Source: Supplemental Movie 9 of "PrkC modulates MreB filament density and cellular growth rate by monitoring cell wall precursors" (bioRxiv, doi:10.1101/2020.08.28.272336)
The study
The authors ask how the rod-shaped bacterium B. subtilis matches cell wall synthesis and growth rate to nutrient conditions. They image fluorescently tagged proteins in live cells in rich and poor media. One protein studied is PrkC, a serine/threonine kinase with a cytoplasmic kinase domain and a periplasmic sensing region.

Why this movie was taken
To look at the behaviour of PrkC itself in living cells. Strain bYS765 carries HaloTag-PrkC, labelled with the dye JF549 for 30 min and washed (10 uM dye in the caption, 1 uM in the methods). The grey signal is JF549 on HaloTag-PrkC, imaged by TIRF microscopy, which favours the cell surface nearest the coverslip. Left panel: cells in CH (casein hydrolysate, rich medium). Right panel: cells in glycerol medium (probably S750 minimal medium with glycerol; slow growth). Frames are 1 s apart with 0.5 s exposures; 120 frames. No clock or scale bar is visible in the frames seen.

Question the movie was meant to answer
Where is the PrkC signal in the cells, and how, if at all, does it move in each medium?

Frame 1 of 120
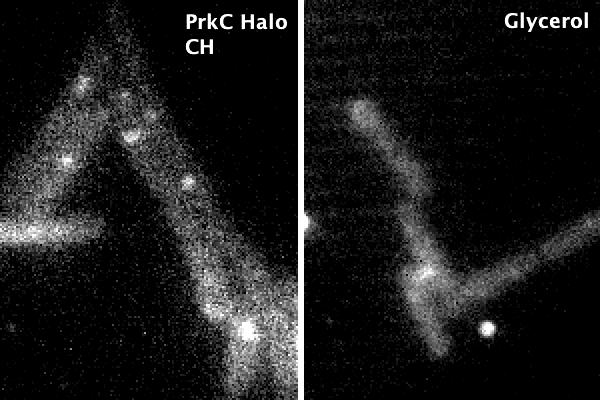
PrkC is a membrane kinase that spans the envelope of B. subtilis. From other work, its external PASTA repeats bind cell wall fragments; lipid II binding is known from related kinases and only proposed for PrkC (PMC5786024). Its internal domain phosphorylates proteins on serine and threonine, which could tie wall synthesis to precursor supply. The rod elongates through Rod complexes, in which MreB and wall synthases travel around the circumference. The movie can test whether PrkC travels with them, stays anchored, or diffuses.

At the start, HaloTag-PrkC is spread along the cell bodies in both media, as expected if most molecules roam the membrane and blur within 0.5 s. In CH, the long right-hand body is two rods side by side, separating lower down, and the left body is probably also a pair; the short cell beneath is single. The CH cells carry compact foci, perhaps PrkC clusters or slower molecules. The glycerol cells look smoother, with a brighter patch where cells meet or overlap and a brighter free pole on the upper cell. The intense spot beside them lies off the cells and is probably dye. Display scaling may differ, so amounts cannot be compared.

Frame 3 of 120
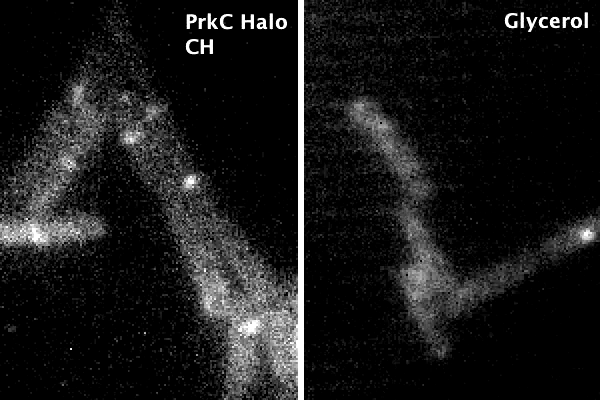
In CH, PrkC seems to exist as a mobile pool plus slower assemblies. Several foci survive for 2 s almost in place, one in each cell of the right-hand pair and one in the left pair, while the haze around them remains spread along the membrane. Freely diffusing single molecules would probably blur or move away, so these foci are likely clusters or molecules held by a partner or the wall. One near the upper left cell edge behaves differently, shifting lengthwise by roughly a third of a cell width in 2 s, which is too fast and in the wrong direction for a Rod complex. A spot in the short horizontal cell sharpens. For the static foci, 2 s is too short to exclude travel at the tens of nanometres per second known for Rod complexes.

In glycerol the diffuse PrkC persists, and most bright spots are fleeting: one flares where the cells meet and is gone a second later, and another appears far along the right-hand cell. The free pole of the upper cell stays brighter. Membrane overlap alone therefore cannot explain the bright spots. Because the off-cell spot also dims and vanishes, drifting dye particles remain as plausible as brief PrkC clustering.

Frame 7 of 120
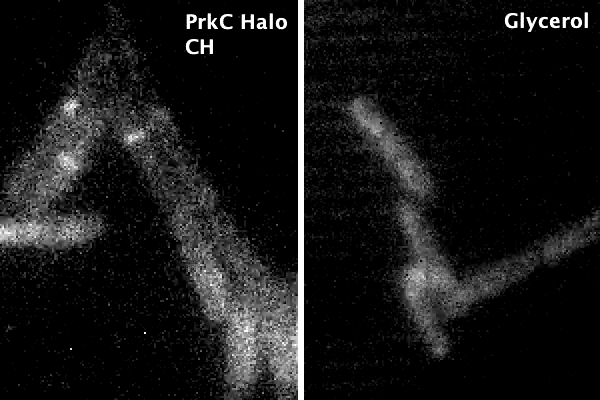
PrkC in CH appears to be held only temporarily at most sites, with individual foci lasting different times while the diffuse membrane pool persists. The bright focus midway across the outer cell of the right-hand pair holds its place, then dims and dissolves into the haze within about 3 s. That softening suits PrkC released to diffuse, although bleaching or movement out of the TIRF field could also end a focus. The focus at the lower cell contact fades too. Three others stay nearly fixed: one near the top of the right-hand pair's inner cell, one in the left pair's inner cell, and one in the short cell. The focus at the left pair's outer edge jumps nearly half a cell width lengthwise in 1 s and then almost stops, unlike the slow, steady crossing expected of a Rod complex. For the fixed foci, 4 s remains too short to exclude slow travel.

In glycerol, PrkC remains mostly diffuse, apart from the brighter pole of the upper cell, which has persisted since the start. Spots flash for one frame elsewhere in that cell, but off-cell specks also appear briefly, so they could be stray dye.

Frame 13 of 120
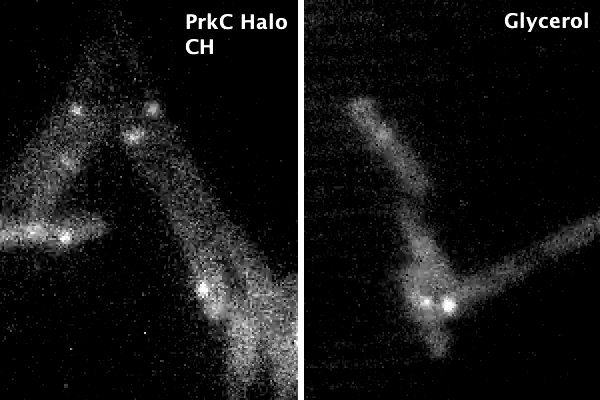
PrkC in CH also forms new foci, so exchange between the diffuse pool and the slow state appears to run both ways. In the outer cell of the right-hand pair, a focus appears near the upper end and lasts at least 5 s, shifting only slightly. In the inner cell, another emerges lower down, brightens over about 2 s and stays nearly in place. PrkC molecules may be captured there one after another, though entry into the TIRF field or haze dimmed by bleaching could also make foci stand out. The older focus near the top of the inner cell remains fixed, while the one in the left pair fades. No focus yet crosses a cell steadily, so confinement fits better than Rod-complex travel.

In glycerol, PrkC stays mainly diffuse, with spots away from the poles mostly lasting one or two frames. Two bright spots now flare at the cell junction. The repeated appearance of spots on cells makes brief PrkC arrest plausible, but faint off-cell specks keep stray dye possible.

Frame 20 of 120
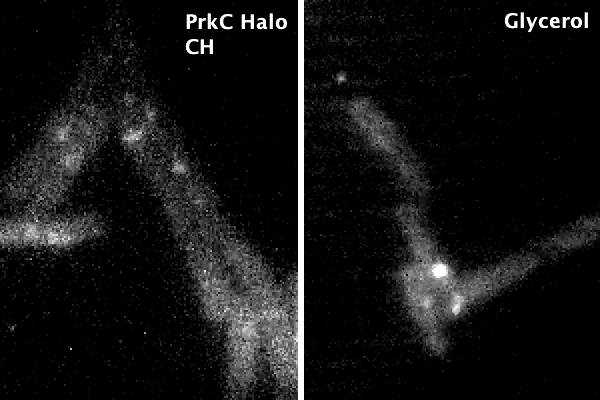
PrkC now shows slower-moving molecules in glycerol too. At the cell junction, one focus stays nearly in place for about 7 s, and another far along the right-hand cell lasts several seconds before merging into the haze. Stray dye drifting past would not easily explain these, though dye stuck beneath a cell could. Stray dye is likelier for the two much brighter spots at the junction, since an off-cell speck appears at the same moment.

In CH, the diffuse PrkC signal has fallen by about a quarter since the start, probably through bleaching, because the glycerol pool has hardly changed. The lower focus of the right-hand pair's inner cell disappears within about 2 s, whereas the one near its top stays put, so hold times vary widely. The left pair's inner focus also persists after dimming. Nearer that pair's outer edge, the signal shifts irregularly, roughly along the long axis. That is not the circumferential path of a Rod complex, and one molecule replacing another could look the same. Probably PrkC in both media alternates between diffusion and transient capture.

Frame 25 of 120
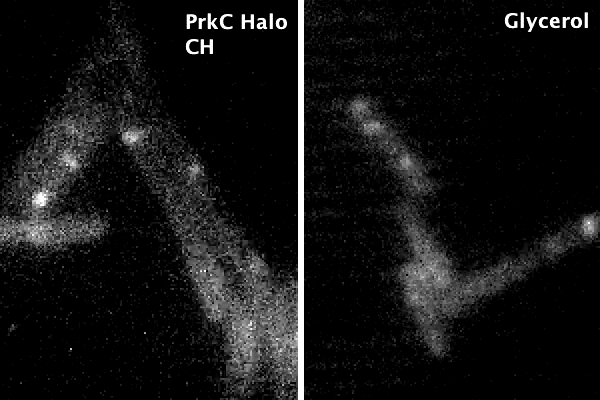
PrkC keeps switching between diffusion and arrest, and the holds look unequal even within one cell. In CH, a focus appears abruptly near the end of the left pair's inner cell, beside the short horizontal cell, and holds for about 1 s, while that cell's older focus and the one near the top of the right-hand pair remain fixed. A focus in the outer cell of the right-hand pair shifts by more than half a cell width in 1 s, mostly lengthwise, then stays near its new place. That suggests a hop between capture sites, or replacement by another molecule, because a Rod complex would need many seconds to go so far and would go around the cell. In the short cell one focus fades into the haze while another stays at its long-held place.

In glycerol, the brightest junction spot lasts 2 s; it shifts once, stops, then vanishes within 1 s. Such abrupt loss suits release or bleaching, but its unusual brightness and a later off-cell speck leave stray dye possible. New foci in the upper cell, one holding for about 1 s, fit PrkC capture better.

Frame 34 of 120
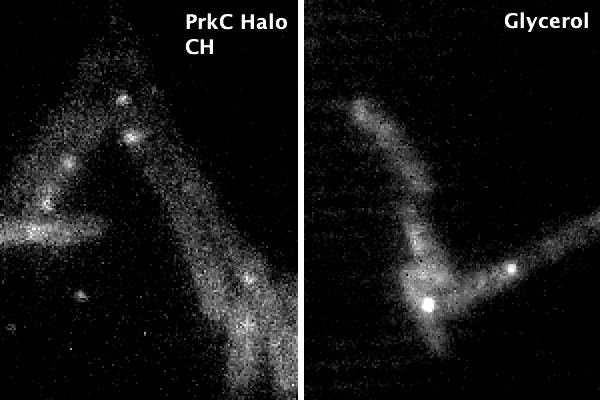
PrkC keeps alternating between the diffuse pool and temporary holds in both media. In glycerol, foci near the end of the upper cell and at the left edge of the junction hold for about 2 s, then fade within another 2 s. New foci form low in the junction and along the right-hand cell and stay put for 1 s. One just above the junction softens into the haze in the same second. The slow state therefore arises repeatedly at different places.

In CH, the focus near the top of the right-hand pair's inner cell remains anchored, and another, closer to the pair's upper end, comes and goes while wandering by less than half a cell width. Lower in the outer cell, a focus shifts lengthwise, then holds for about 5 s, again unlike steady circumferential travel. The focus near the end of the left pair's inner cell strays irregularly and returns. Off-cell specks also stay in place, so brief persistence alone does not exclude stuck dye. The clustering of events on cells still favours PrkC capture.

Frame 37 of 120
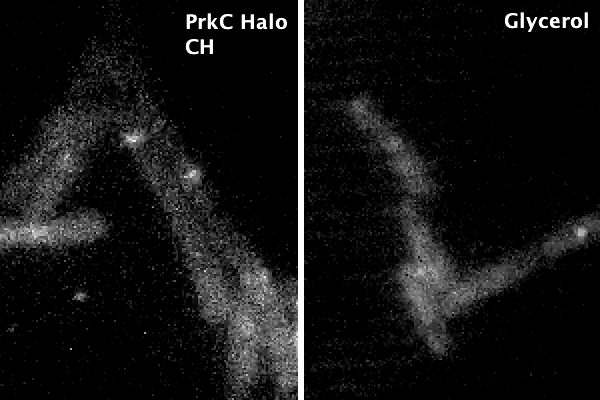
PrkC continues to leave the held state and re-enter it elsewhere, and most holds end within seconds. In glycerol, the very bright focus low in the junction vanishes in 1 s. The one along the right-hand cell dims and stretches as it shifts a short way toward the junction, mostly along the long axis, then is lost within another 2 s. That slackening suits PrkC loosening from its site and drifting in the membrane, whereas the junction spot's abrupt loss and brightness make stray dye likely there. A new junction focus peaks and fades within about 2 s, and another appears far along the right-hand cell; 1 s frames cannot link it to the lost one.

In CH, the anchored focus of the right-hand pair's inner cell stays put, while the one nearer the upper end fades within 2 s. In the outer cell, a weak focus appears, then fades as a stronger one gathers within 1 s about half a cell width farther up. That could be a hop or a second PrkC molecule caught at a new place, so local capture is only one reading. The left pair's foci dim, and none travels steadily across the cell.

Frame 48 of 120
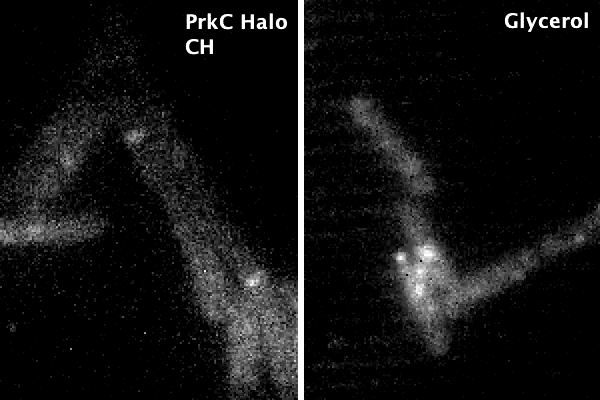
PrkC seems able both to stay at a holding site and to drift along the membrane. In CH, the focus near the top of the right-hand pair's inner cell stays anchored throughout. In the outer cell, a focus does not simply dim and recover in place: it wanders lengthwise over more than half a cell width, two foci overlap briefly, and one brightens near the first position before it is lost by 11 s. Wandering and replacement cannot be separated here. A left-pair focus fades and returns, which blinking, brief exit from the TIRF field or recapture would all explain.

A fainter focus higher in the outer cell advances in uneven steps for about 5 s, covering more than a cell width. Its largely lengthwise path and its speed, a few hundred nanometres per second if the cells are about 0.9 µm wide, fit diffusion and not a Rod complex, though successive molecules are possible.

In glycerol, a focus above the junction stretches and shifts away from it within 2 s, then disappears. A very bright spot on the right-hand cell lasts one frame, and several then flare at the junction. Their arrival just after a brilliant off-cell spot makes stray dye at least as likely as PrkC clustering.

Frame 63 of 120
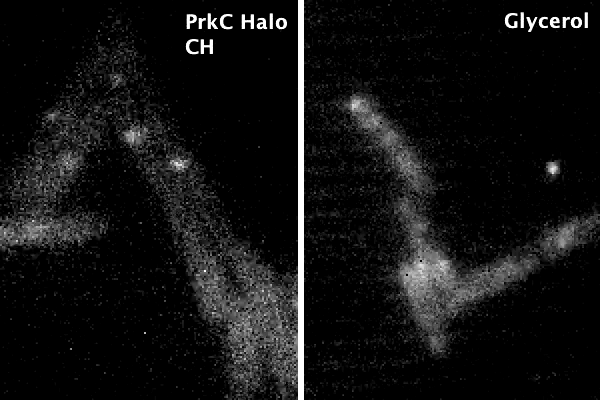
In CH, some PrkC is now held long enough to test Rod-complex travel properly. In the outer cell of the right-hand pair, a focus lying midway across the cell, where sideways travel would be easiest to see, appears within 3 s and stays within a small fraction of a cell width for about 12 s, dimming and recovering midway. MreB in other work moves at about 37 nm/s (PMC7468405), so a complex at that speed should have crossed roughly half the cell. The anchored focus in the neighbouring inner cell also stays fixed, and the left pair's remains. Attachment to wall material or a static partner therefore fits better, but the partner is unknown. The lower focus of the outer cell differs: it jumps lengthwise by more than half a cell width within 2 s, then stays near its new place for about 4 s before fading.

In glycerol, the very bright junction patch is brief, but one low spot holds for about 5 s. An off-cell spot then holds still for 5 s with fluctuating brightness, so stuck dye can mimic PrkC capture. Dimmer foci along the right-hand cell change place too quickly to link, while diffuse PrkC persists.

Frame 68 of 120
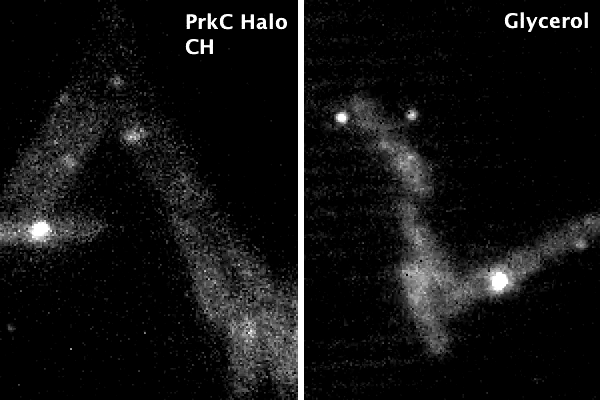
PrkC in CH now shows both behaviours at once, with some molecules held and one drifting along the membrane. In the outer cell of the right-hand pair, the focus held for about 12 s is almost lost within 1 s without moving off visibly, which suits bleaching of one or a few dyes or sudden release. The anchored focus in the inner cell and the left pair's focus stay fixed. At the left pair's outer edge, a focus moves about three-quarters of a single cell's width toward the upper end in 4 s, fading on the way. That lengthwise path, several times faster than a Rod complex, fits slow diffusion better.

In glycerol, a focus along the right-hand cell shifts toward the junction and is lost within 3 s, while diffuse PrkC persists. Brilliant spots at the junction and on the right-hand cell build within 1–2 s, as does one in the CH short cell beside its long-held focus. A spot beyond the upper glycerol cell's tip does the same, so gradual brightening is weak evidence of PrkC gathering; dye landing could mimic it.

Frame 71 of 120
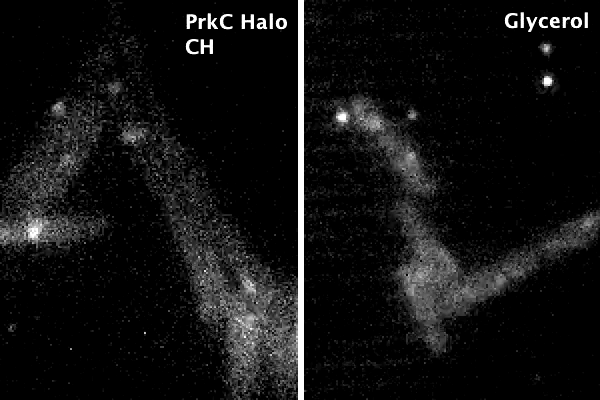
PrkC in CH now shows a reversal of direction, as diffusion predicts and steady Rod-complex travel does not. The focus at the left pair's outer edge, which had been fading as it drifted toward the upper end, brightens and shifts back by nearly half a cell width within 1 s, though a second molecule could have replaced it. The intense spot in the short cell dims over about 2 s as its peak slides along the long axis toward that cell's long-held focus, perhaps loosening as dyes bleach and uncovering the older focus. The anchored focus of the right-hand pair's inner cell persists, and a new one low in the outer cell holds for 1 s.

In glycerol, the brilliant spot on the right-hand cell stays fixed for 2 s, then is lost within 1 s, leaving diffuse PrkC. A dimmer focus in the upper cell persists for about 3 s. A spot at the end of the lower cell, facing the upper cell, holds for 1 s; two near the junction last one frame each. Off-cell spots also appear abruptly, and one blinks off and returns, so sudden loss or recovery cannot by itself indicate PrkC release or recapture.

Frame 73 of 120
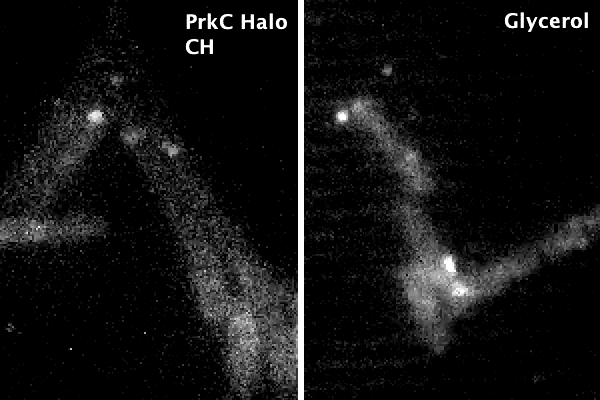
PrkC in CH keeps exchanging between held and diffuse states, and most holds turn over here within 2 s. The focus at the left pair's outer edge and the intense spot in the short cell fade without moving off visibly, and one low in the right-hand pair's outer cell fades with a small shift, which suits bleaching or release into the haze. Meanwhile, a new focus in the left pair's inner cell, near its edge, brightens sharply in place. Another in the outer cell of the right-hand pair, across from the anchored focus, brightens while shifting slightly lengthwise. The left pair's long-lived focus almost disappears in the last second, but it has dimmed and returned before.

In glycerol, a bright patch appears where the right-hand cell meets the junction, drawn out along that cell, and is replaced 1 s later by two compact spots. Movement within one exposure followed by arrest could produce this, as could new arrivals. Their brightness and the changing off-cell spots leave stray dye possible, so diffuse PrkC remains the firmer finding.

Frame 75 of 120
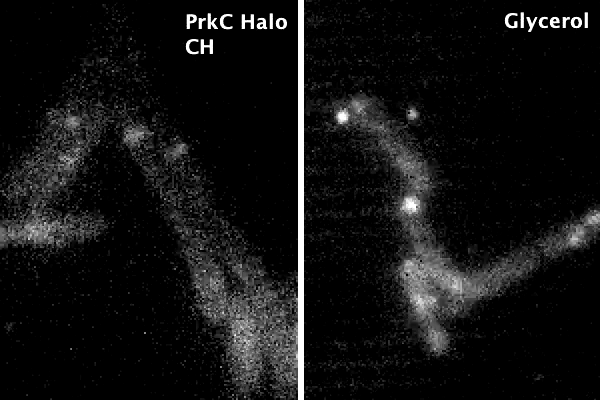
PrkC keeps turning over between held and diffuse states without a steady crossing of any cell. In CH, the focus near the left pair's inner edge dims sharply within 1 s and is gone by 2 s. A weaker focus nearer the middle of that pair is already visible while the first fades, so separate molecules explain this better than one travelling across. The pair's long-lived focus is visible again, so its recent dimming was probably blinking or recapture at the same site. The anchored focus of the right-hand pair's inner cell stays in place, while the focus in the neighbouring outer cell softens, spreads and shifts slightly, as expected of PrkC loosening into the membrane pool or bleaching.

In glycerol, one junction spot shrinks while the other stretches along the right-hand cell, and both are nearly gone by 2 s. A brilliant spot appears within 1 s at the end of the lower cell that faces the upper cell; like the persistent off-cell spots, it may be dye. Dimmer foci far along the right-hand cell change position and number each second, more consistent with brief PrkC holds within a mobile pool.

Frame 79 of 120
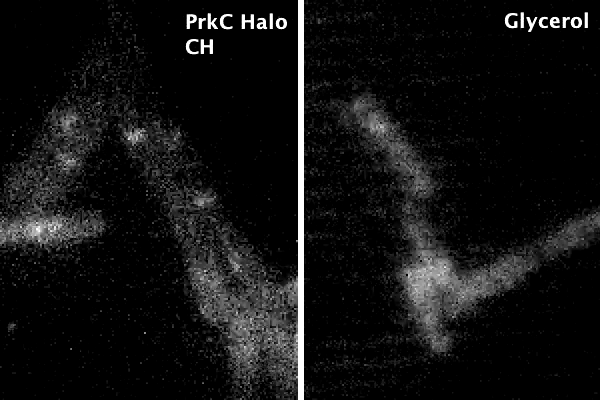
PrkC in glycerol is again chiefly a diffuse membrane pool. The brilliant spot at the lower cell's facing end shifts very slightly, then vanishes within 1 s, and dimmer foci along the right-hand cell last a frame or two. That spot sat beside the gap between two cells. In other work PrkC concentrates at septa and poles of growing cells (PMC5786024), but once the spot is gone no enrichment remains there. The junction stays brighter without compact foci, so overlapping membranes probably account for its steady haze. The off-cell spot persists for 3 s before vanishing, so stray dye remains possible for the brilliant one.

In CH, PrkC is still held at the anchored focus of the right-hand pair's inner cell, while the focus in the outer cell drifts toward the upper end as it fades over 2–3 s. The left pair's long-lived focus dims and returns nearly in place, again suggesting blinking or recapture. The short cell's long-held focus brightens within 1 s, and a new one appears in the right-hand pair's outer cell without any visible approach.

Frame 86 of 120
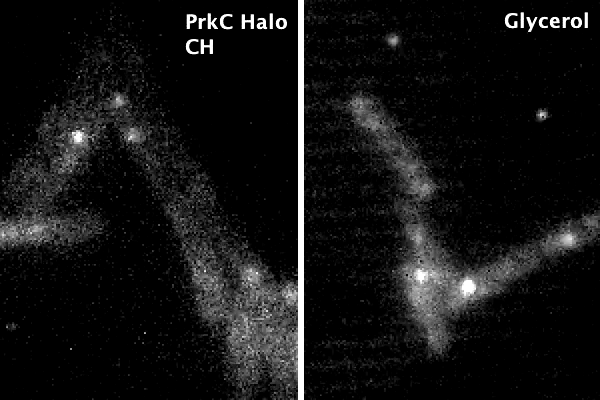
PrkC shows one brief exception to its usual lengthwise drift. In CH, a focus low in the right-hand pair's outer cell brightens while moving crosswise toward that cell's outer edge, covering about half a cell width in some 4–5 s. If one molecule made that move, it averaged around 100 nm/s, taking the cell as 0.9 µm wide. That is about three times the 37 ± 16 nm/s reported for MreB (PMC7468405), so the direction fits Rod-complex travel but the speed does not. The focus then dims and reappears farther down the cell, which fits diffusion or replacement better than a sustained crossing. The anchored focus of the inner cell remains. Its persistence for over a minute suggests several PrkC molecules or repeated capture at one site. A focus in the left pair's inner cell brightens in place within 1 s.

In glycerol, a focus far along the right-hand cell holds for 3 s while dimming and recovering, consistent with local PrkC retention. Two brilliant spots elsewhere are gone within 1–2 s, and another beside the junction appears together with two off-cell spots, so stray dye remains plausible.

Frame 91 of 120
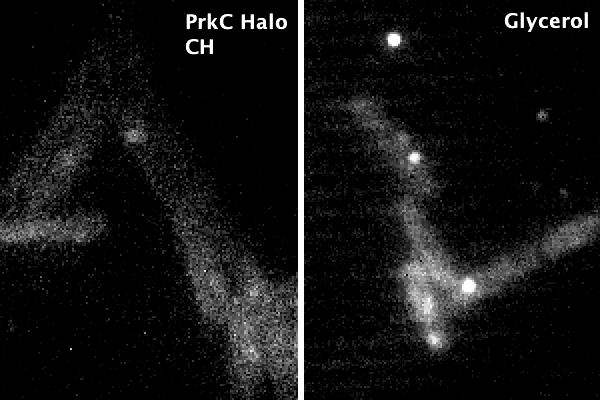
In CH, PrkC is left mainly at its long-lived sites within the diffuse membrane pool. The bright focus in the left pair's inner cell fades over about 4 s while drifting roughly half a cell width toward the upper end, a lengthwise path that suits PrkC coming loose and diffusing. Foci near the right-hand pair's upper end and low in its outer cell also shift as they fade, mostly sooner. Gradual dimming may reflect several PrkC molecules leaving or bleaching in turn, or slow exit from the TIRF field. The anchored focus of the right-hand pair's inner cell survives clearly, slightly broadened; those in the left pair and the short cell are weak but still in place. The earlier crosswise move does not resume.

In glycerol, the focus far along the right-hand cell holds for 2 s more, then is lost within 1 s, while the junction focus spreads before dissolving, as expected of PrkC returning to the haze. Signal at the lower cell's end appears, goes and returns, suggesting recapture or new arrivals. The brilliant spot beside the junction stays fixed for all 5 s, but an equally bright off-cell spot holds still for 4 s, so stuck dye explains it just as well.

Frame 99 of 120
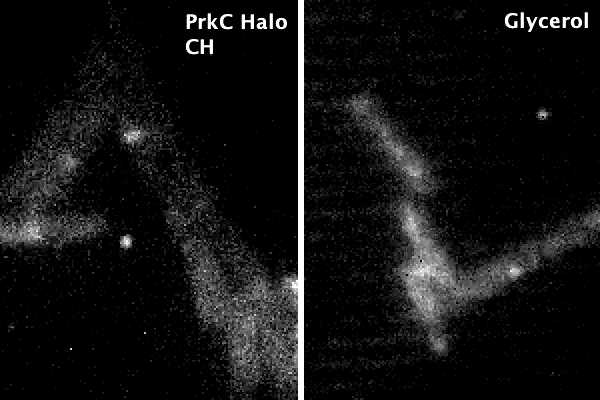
PrkC in CH stays concentrated at the same few sites. The left pair's inner-cell focus is weak, then strengthens in nearly the same place over the last seconds, consistent with recapture or blinking. The right-hand pair's inner focus stays anchored, while another appears for about 3 s in the neighbouring outer cell and then fades. The two briefly line up as a crosswise band, but they lie in separate cells, so this is not travel around one. A brilliant spot near the short cell's tip fades within 2 s; a later one lies just beyond that tip, so stray dye can mimic PrkC in CH too.

In glycerol, the brilliant junction spot is lost within 2 s and others come and go, while the membrane pool persists. Two off-cell spots stay fixed for most of these 8 s, so stuck dye is now a regular feature. The gap between the upper two cells looks dim, as does a narrow gap along the right-hand cell, so PrkC shows no lasting enrichment at these probable cell boundaries. Their membranes may, however, curve out of the TIRF field.

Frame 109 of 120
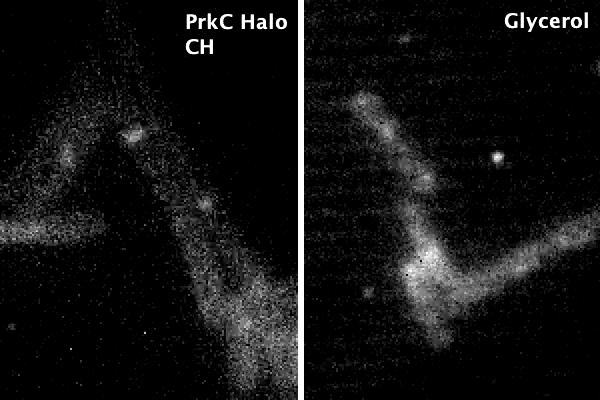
PrkC keeps being held at a few recurring places within a mobile membrane pool. In CH, the right-hand pair's inner focus stays anchored for all 10 s. In the outer cell, a focus emerges by 7 s and strengthens over the next 3 s almost in place, suggesting local capture rather than arrival by travel. The left pair's inner-cell focus varies in brightness, and a second spot lengthwise from it makes it look drawn out, but neither crosses the cell. The short cell's focus weakens toward the haze.

In glycerol, the focus on the junction side of the right-hand cell's narrow gap is lost within 2 s, yet signal returns near there by 5 s. Brief foci also appear at the facing ends of the upper and lower cells. PrkC may thus be caught repeatedly near these probable boundaries, without stable enrichment; chance and rounded poles remain alternatives. A brilliant spot at the upper cell's end is gone within 2 s, and one at the lower cell's far end holds for about 3 s; off-cell spots keep stray dye plausible.

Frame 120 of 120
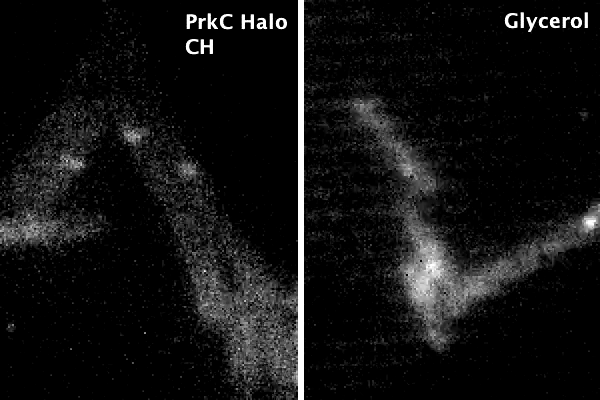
PrkC ends as it began, spread along the membrane with some molecules held locally, and sustained circumferential travel has not appeared in either medium. In CH, the right-hand pair's inner focus stays anchored through these last 11 s. The outer cell's focus is lost within 2 s, and another appears higher in that cell in the last 2 s, too late to show whether PrkC hopped or a new molecule arrived. The left pair's inner-cell focus fades and recovers slightly displaced, suggesting blinking or recapture nearby.

In glycerol, compact on-cell foci mostly come and go within about 2 s. An off-cell spot holds still for 8 s, as long as the longest clear on-cell hold, so stuck dye could mimic even that. The cells' haze is now about a third brighter than in the first 30 s, while the CH haze has halved. PrkC could hardly accumulate so fast in slow-growing cells; more dye reaching or sticking to them, or cells settling closer to the coverslip, is likelier, so part of this haze may not be PrkC. Long holds are clearer in CH, but so few cells cannot establish a nutrient effect. PrkC probably samples envelope signals while roaming rather than riding Rod complexes; its kinase activity is not visible here.

